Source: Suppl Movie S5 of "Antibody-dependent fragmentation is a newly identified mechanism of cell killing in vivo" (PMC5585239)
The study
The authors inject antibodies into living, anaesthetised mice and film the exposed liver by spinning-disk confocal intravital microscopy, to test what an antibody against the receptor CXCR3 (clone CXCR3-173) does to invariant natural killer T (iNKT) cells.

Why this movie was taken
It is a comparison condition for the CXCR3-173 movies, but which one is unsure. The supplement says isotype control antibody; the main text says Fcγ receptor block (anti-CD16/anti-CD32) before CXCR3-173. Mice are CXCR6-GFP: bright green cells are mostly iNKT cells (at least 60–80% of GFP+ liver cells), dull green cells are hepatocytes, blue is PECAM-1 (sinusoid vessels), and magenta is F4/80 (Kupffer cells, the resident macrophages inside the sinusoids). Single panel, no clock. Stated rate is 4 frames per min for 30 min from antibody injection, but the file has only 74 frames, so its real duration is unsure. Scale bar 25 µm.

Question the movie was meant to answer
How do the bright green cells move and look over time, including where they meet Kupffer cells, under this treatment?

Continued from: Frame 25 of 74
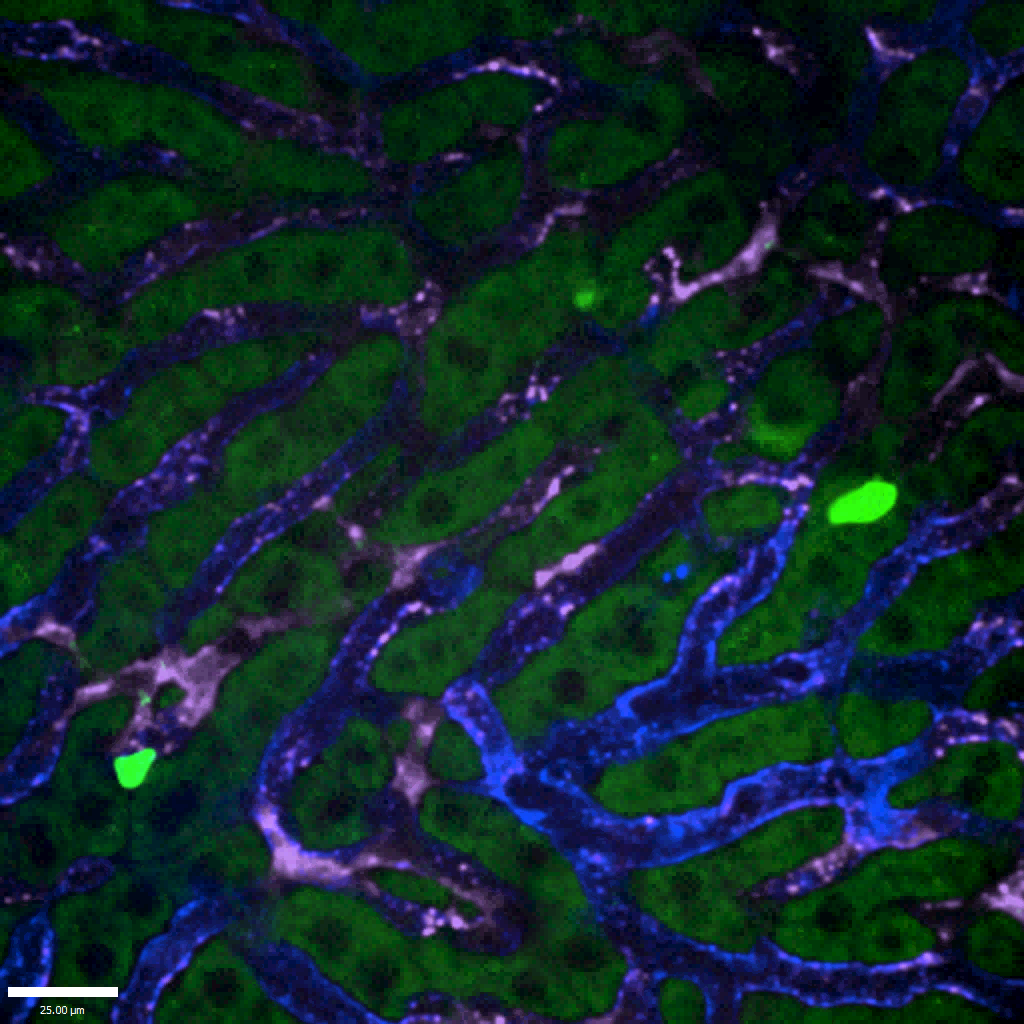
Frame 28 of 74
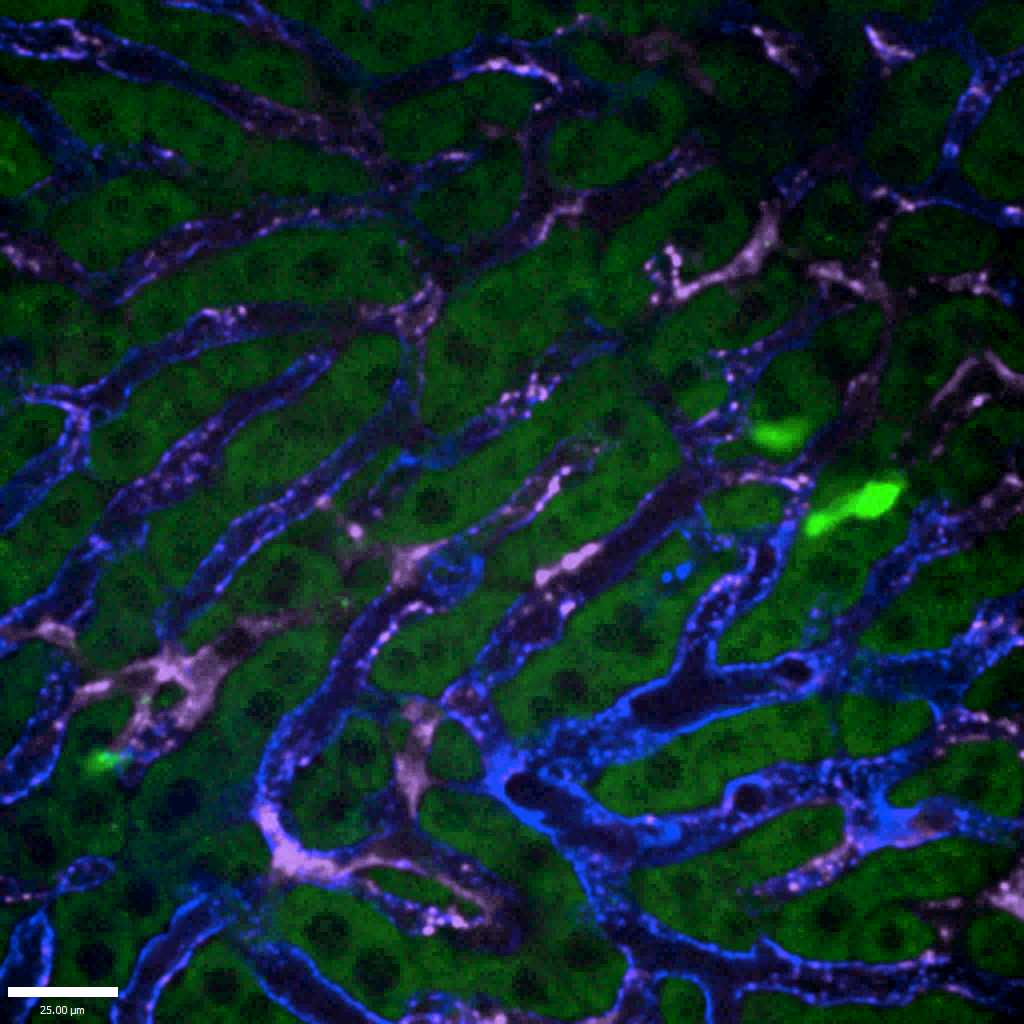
The cell that crawled off the Kupffer cell appears to keep moving, now out of the imaged plane. Over roughly 45–75 s its bright profile shrinks and dims step by step, leaving a faint patch about 7 µm to the side, just beyond the F4/80-positive arm. Because the Kupffer cell stays sharp, the cell is probably following its sinusoid to another depth, further weakening the case for arrest at the macrophage. The small GFP spot stays on the Kupffer cell.

The vessel-side cell of the joined pair re-emerges. Its rounded lobe pushes out about 6 µm, through a narrow waist, toward the PECAM-1-rich sinusoid, while the outer cell holds or creeps outward. The earlier withdrawal was therefore not committed; the vessel-side cell has probably rebuilt its front on the side away from its partner.

The dim neighbour brightens into a compact oval as the isolated profile fades again at its fixed site. Neither moves far sideways, so opposite changes in depth, or a slight tilt of the tissue, explain this better than two cells crawling through.

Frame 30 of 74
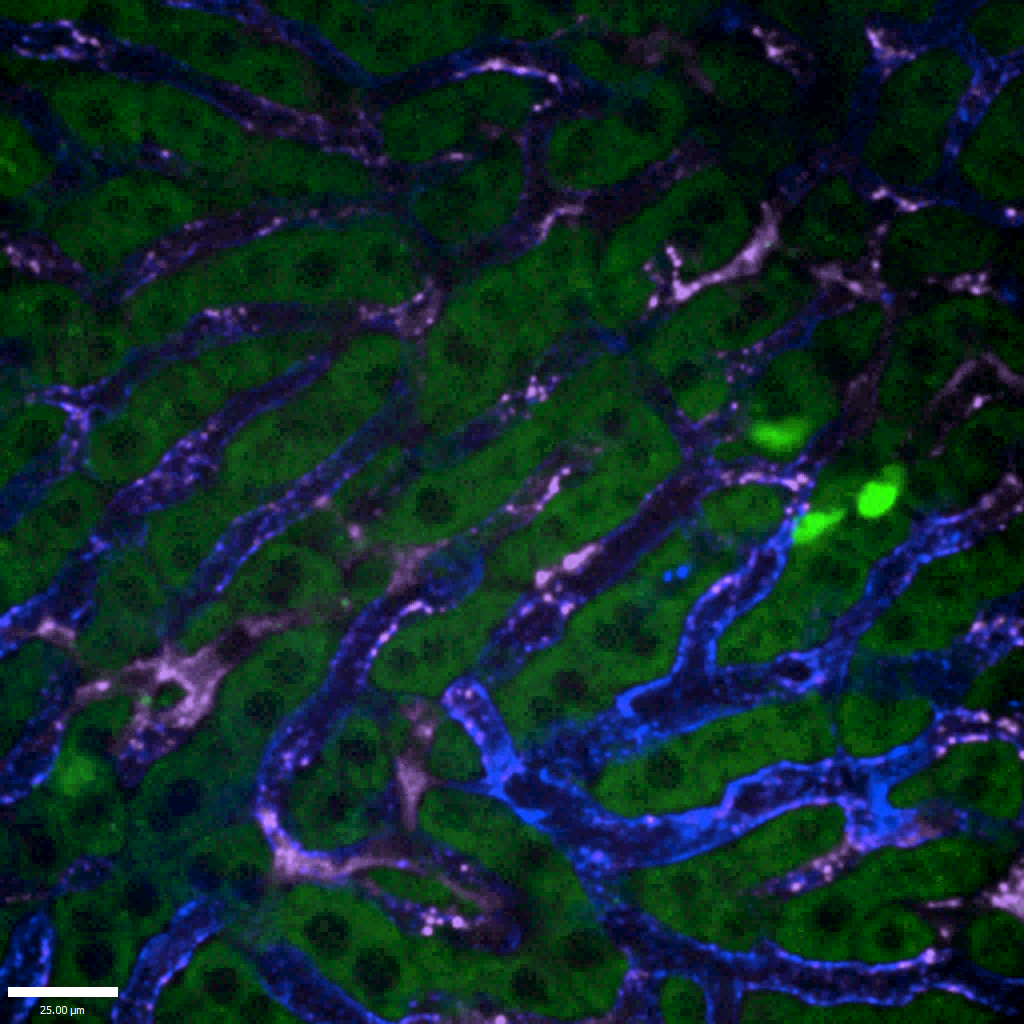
The two GFP-bright cells break their close contact. The waist between them first thins and then disappears over about 30–50 s, leaving a gap of roughly 3 µm. The vessel-side cell advances about 3 µm until it abuts the PECAM-1-positive sinusoid wall, tapering behind like a crawling lymphocyte with a trailing tail. Its partner stays nearly in place, rounds up and pushes a short, dimmer lobe away from it. Each now has its own front, and together they cover about the same area as the joined outline, as expected when two motile cells part rather than one cell being torn.

The cell that left the Kupffer cell continues away from it: its faint GFP signal shifts about 6–7 µm farther and becomes broad and diffuse, as expected if it is crawling deeper. The Kupffer arms hold their shape, and the small GFP spot remains behind, so it is separate from the departing cell.

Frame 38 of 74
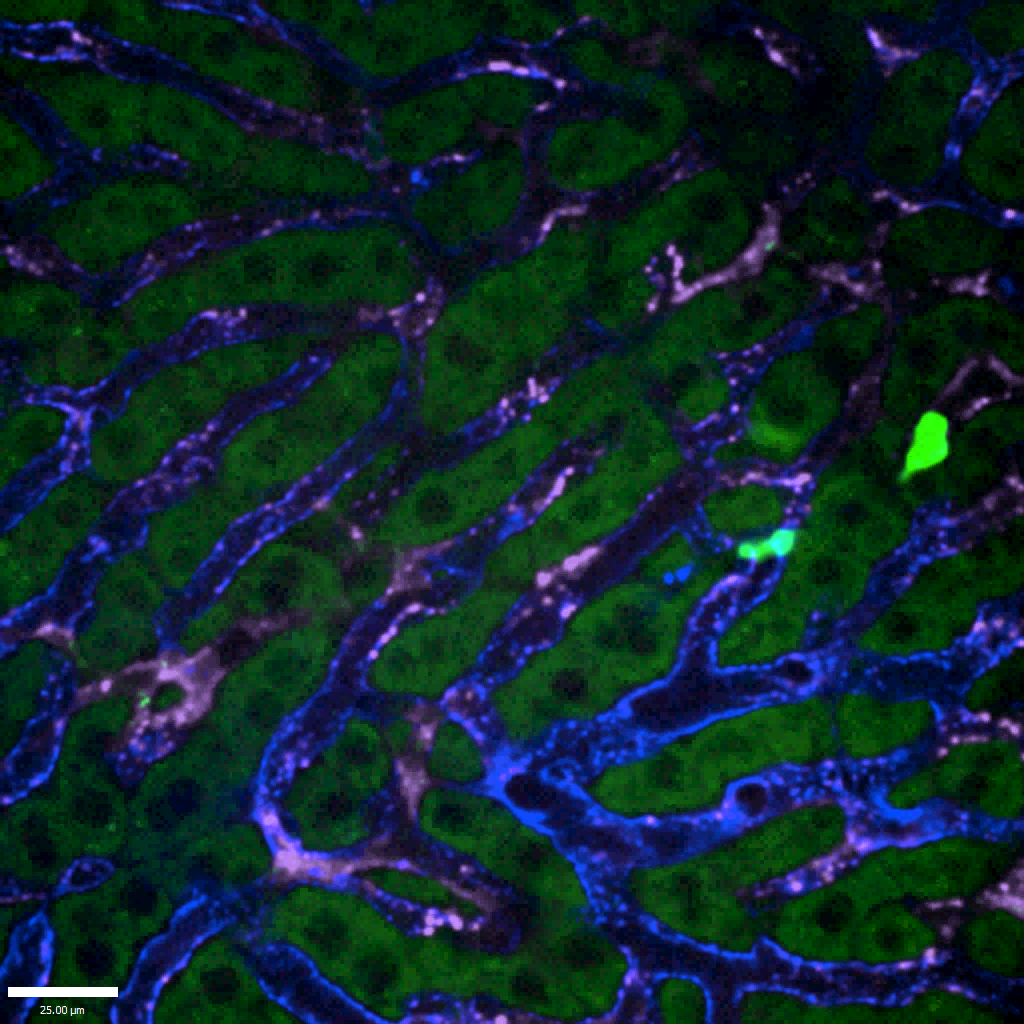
The two GFP-bright cells that had been pressed together now crawl apart. Over about 2–3 min the gap between their centres grows from roughly 16 to 43 µm. They leave in opposite directions, which blood flow in one shared vessel would not readily produce.

The outer cell pushes its front lobe forward first, then brings its rear through a waist and becomes a teardrop with a broad front and thin tail. It covers about 16 µm, probably through actin protrusion ahead and myosin contraction behind, and nears another Kupffer cell arm.

Its partner enters the PECAM-1-positive sinusoid, its GFP overlapping that signal, then turns across the vessel and extends a lobe toward a side branch, perhaps choosing a path at a junction.

The neighbour above fades to a crescent, and the cell that left the Kupffer cell is no longer visible. The GFP spot remains on that macrophage. Patrol therefore continues, with no lasting arrest seen in these cells.

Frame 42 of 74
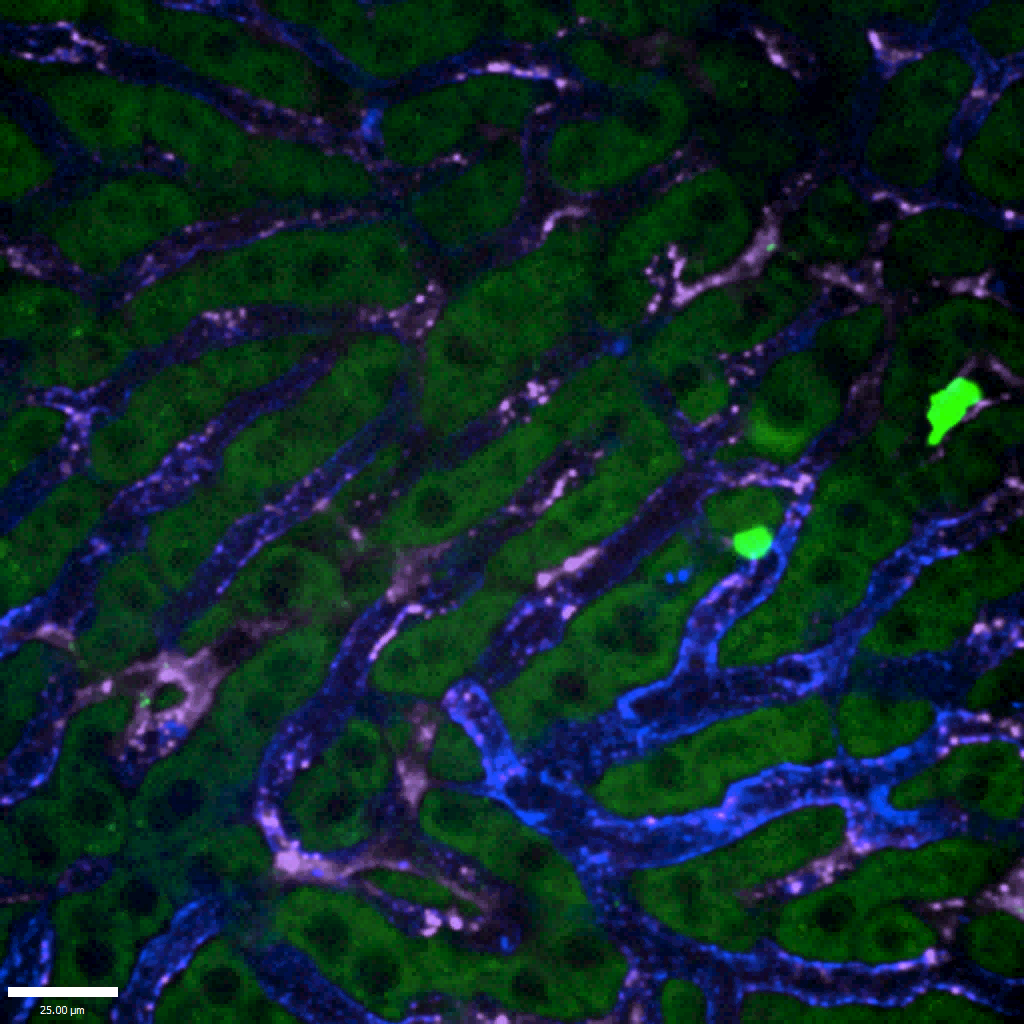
The two separated GFP-bright cells are now on different paths: one crawls onto a new Kupffer cell while the other pauses to turn. The outer cell travels about 10 µm over roughly 60–100 s, fairly steadily, with front and rear advancing together, as expected when actin protrusion ahead and contraction behind are coupled. Its broad front reaches and partly overlaps the F4/80-positive arm it was approaching. It has not slowed or rounded there, so this is probably the start of another contact during patrol; whether it stops remains open.

Its partner supports the turn suggested earlier. The lobe in the main sinusoid withdraws as the body gathers toward the side branch, shifting only about 4 µm and rounding to about 8–9 µm across. It no longer overlaps the PECAM-1 signal, and it is probably between protrusions rather than arrested, though part may extend out of plane.

The dim neighbour and the GFP spot on the first Kupffer cell barely change.

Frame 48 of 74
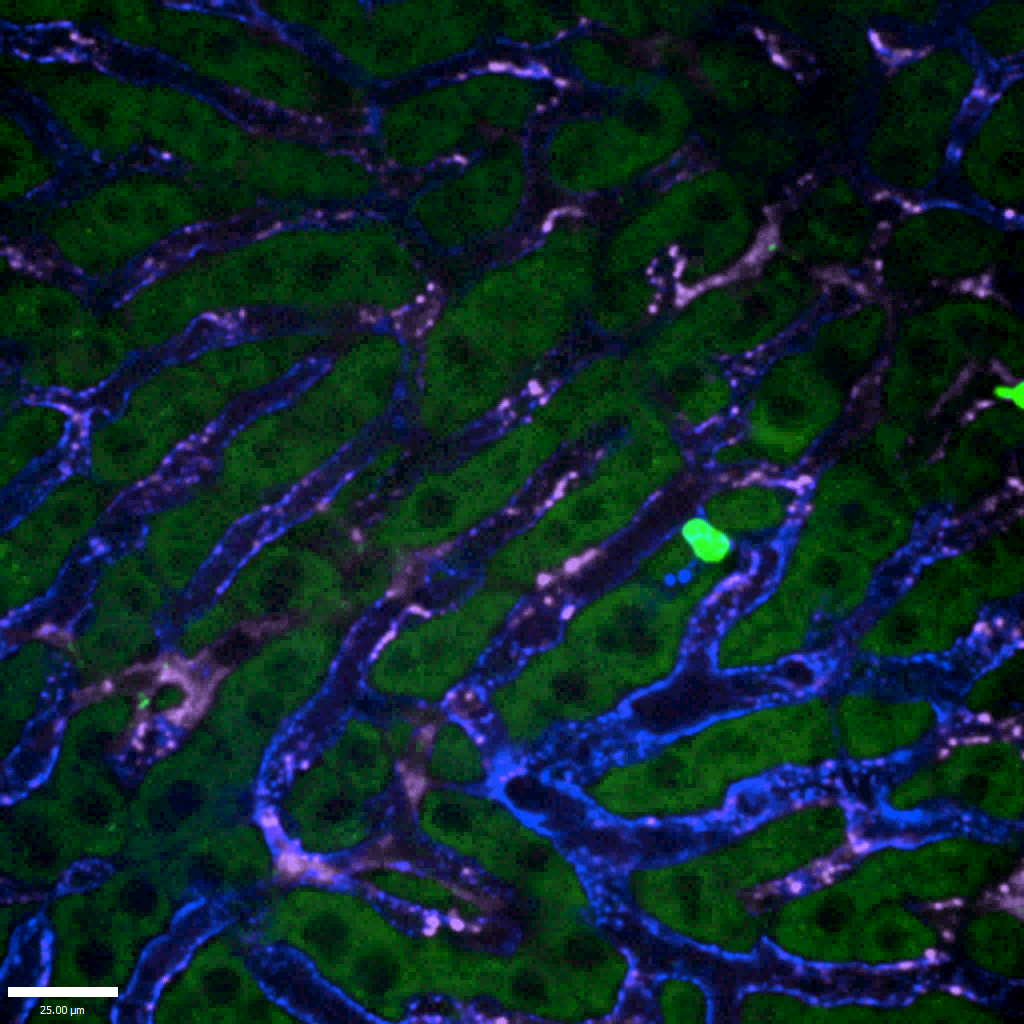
Both GFP-bright cells keep patrolling, and the Kupffer cell contact that had just begun proves brief. The outer cell crosses the F4/80-positive arm without stopping and crawls out of the imaged field, leaving only its narrow tail in view. That tail moves about 18 µm over roughly 1.5–2.5 min, trailing behind the advancing front, while the macrophage's arms stay in place. This is a second encounter without lasting arrest, although what happens beyond the field is unknown.

Its partner completes the turn. It leaves the PECAM-1-rich sinusoid and travels about 10 µm at a slower, fairly steady pace, so the earlier pause was brief. The compact body then pushes a new lobe toward the neighbouring sinusoid, along a faint PECAM-1-positive link. It is probably crossing a narrow connecting branch, with actin protrusion choosing the new direction.

The dim neighbour holds its place and fades only at the end, too briefly to call departure. The GFP spot stays on the first Kupffer cell.

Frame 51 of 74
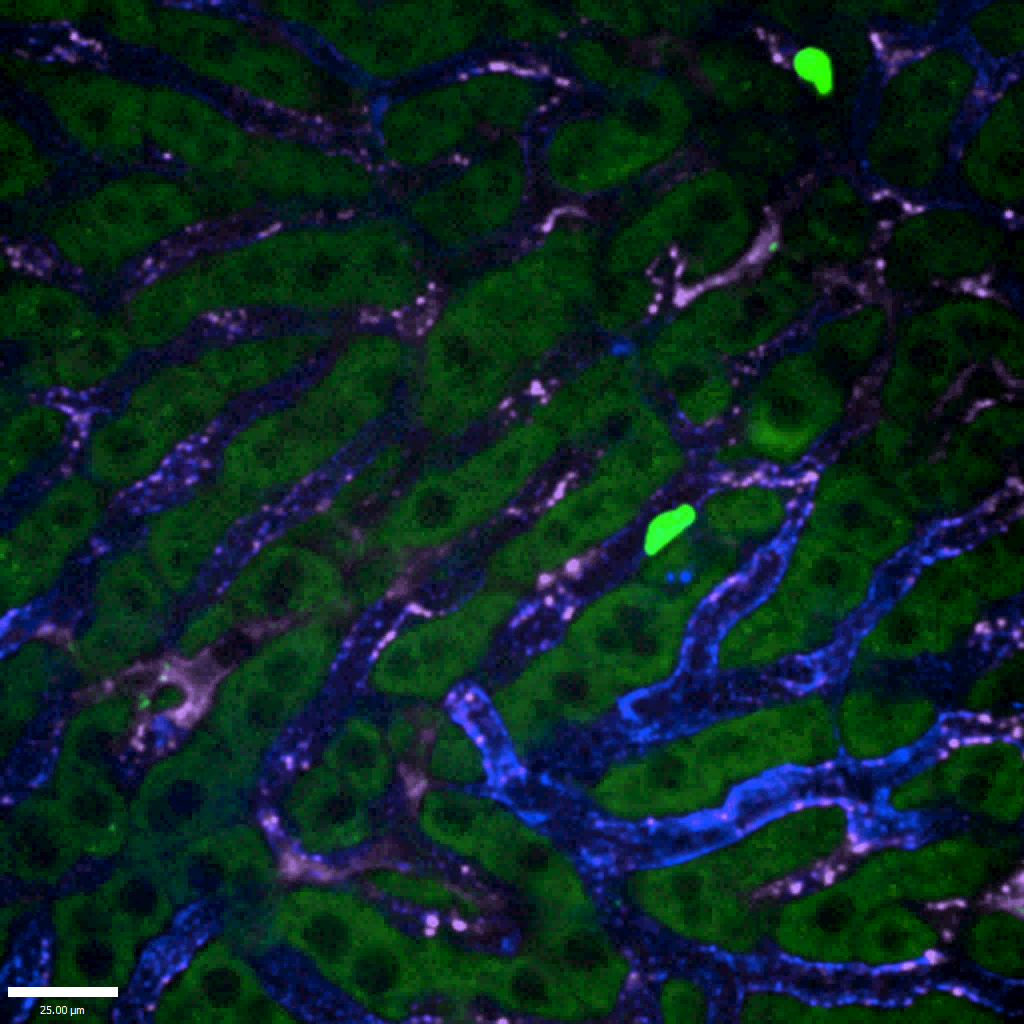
The patrolling GFP-bright cell that left the PECAM-1-rich sinusoid now enters the neighbouring one and turns to follow it, supporting the idea that it used a narrow connecting branch. The cell first stretches toward the new vessel, then its front swings around the corner while the rear stays in the branch, bending the body into a boomerang. The rear then follows, and the cell straightens along the sinusoid, having moved about 8–9 µm over roughly 45–75 s. This sequence fits actin protrusion choosing the direction, with rear contraction pulling the body through, rather than drift in blood. Its front now points toward F4/80 signal farther along the vessel, but there is no contact yet.

The outer cell's tail leaves the field. Another GFP-bright cell appears abruptly beside a distant Kupffer cell process, partly overlapping F4/80. It may have crawled up from depth or arrived in blood; one frame cannot show whether it is stopping there.

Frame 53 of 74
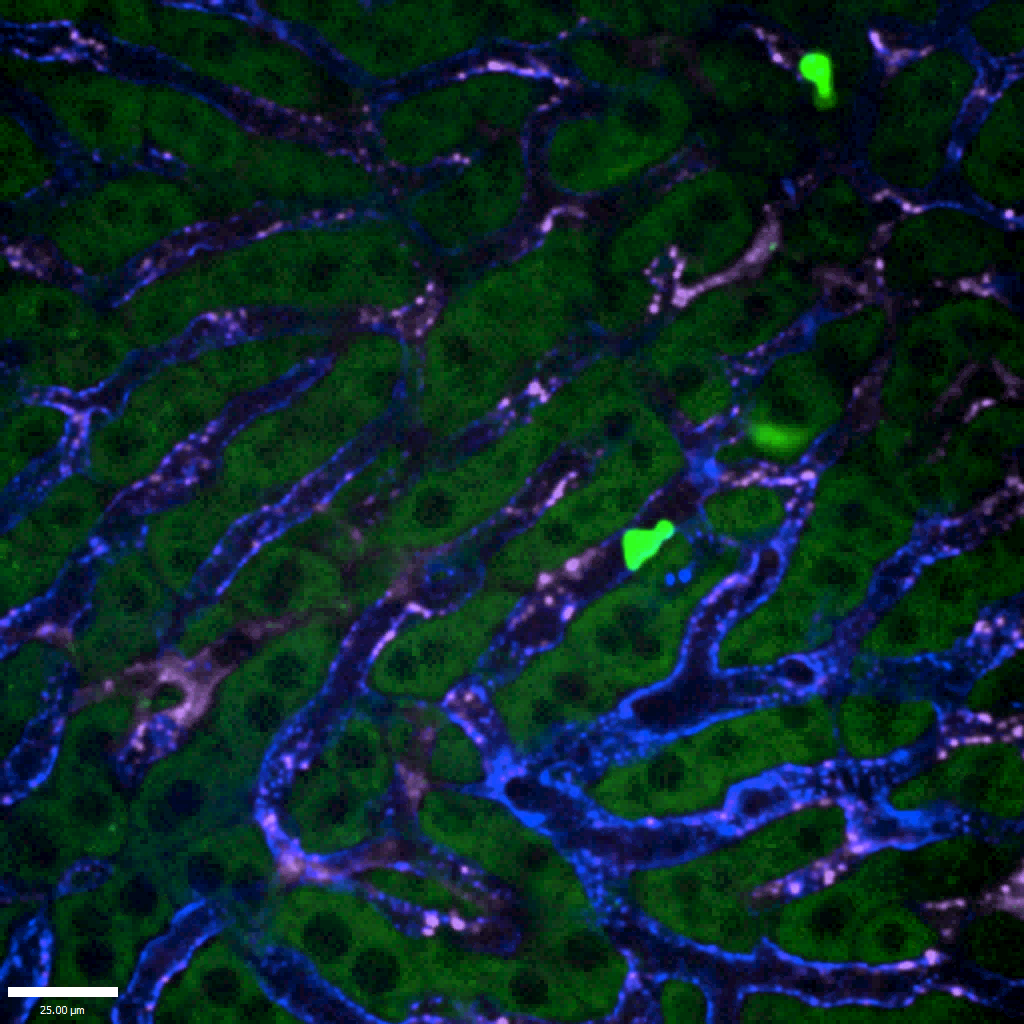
The GFP-bright cell that turned into the neighbouring sinusoid keeps crawling along it, with its rear now catching up. Over roughly 30–50 s its front advances about 4–5 µm and broadens across the lumen, while its rear moves about 6–7 µm and is pinched behind a waist into a small knob. That shape resembles the uropod of a crawling lymphocyte, with actin probably spreading the front while myosin squeezes the back forward. The even steps argue against passive drift. The cell closes on the F4/80 signal ahead, but a gap of several micrometres remains, so contact has not begun.

The cell that appeared beside the distant Kupffer cell process holds its place, so it is probably adherent rather than passing in blood. Its body narrows and its tail becomes longer and dimmer, perhaps dipping through depth. This active reshaping does not yet distinguish probing from arrest.

The dim neighbour brightens in place as PECAM-1 sharpens, so a focus shift could explain it.

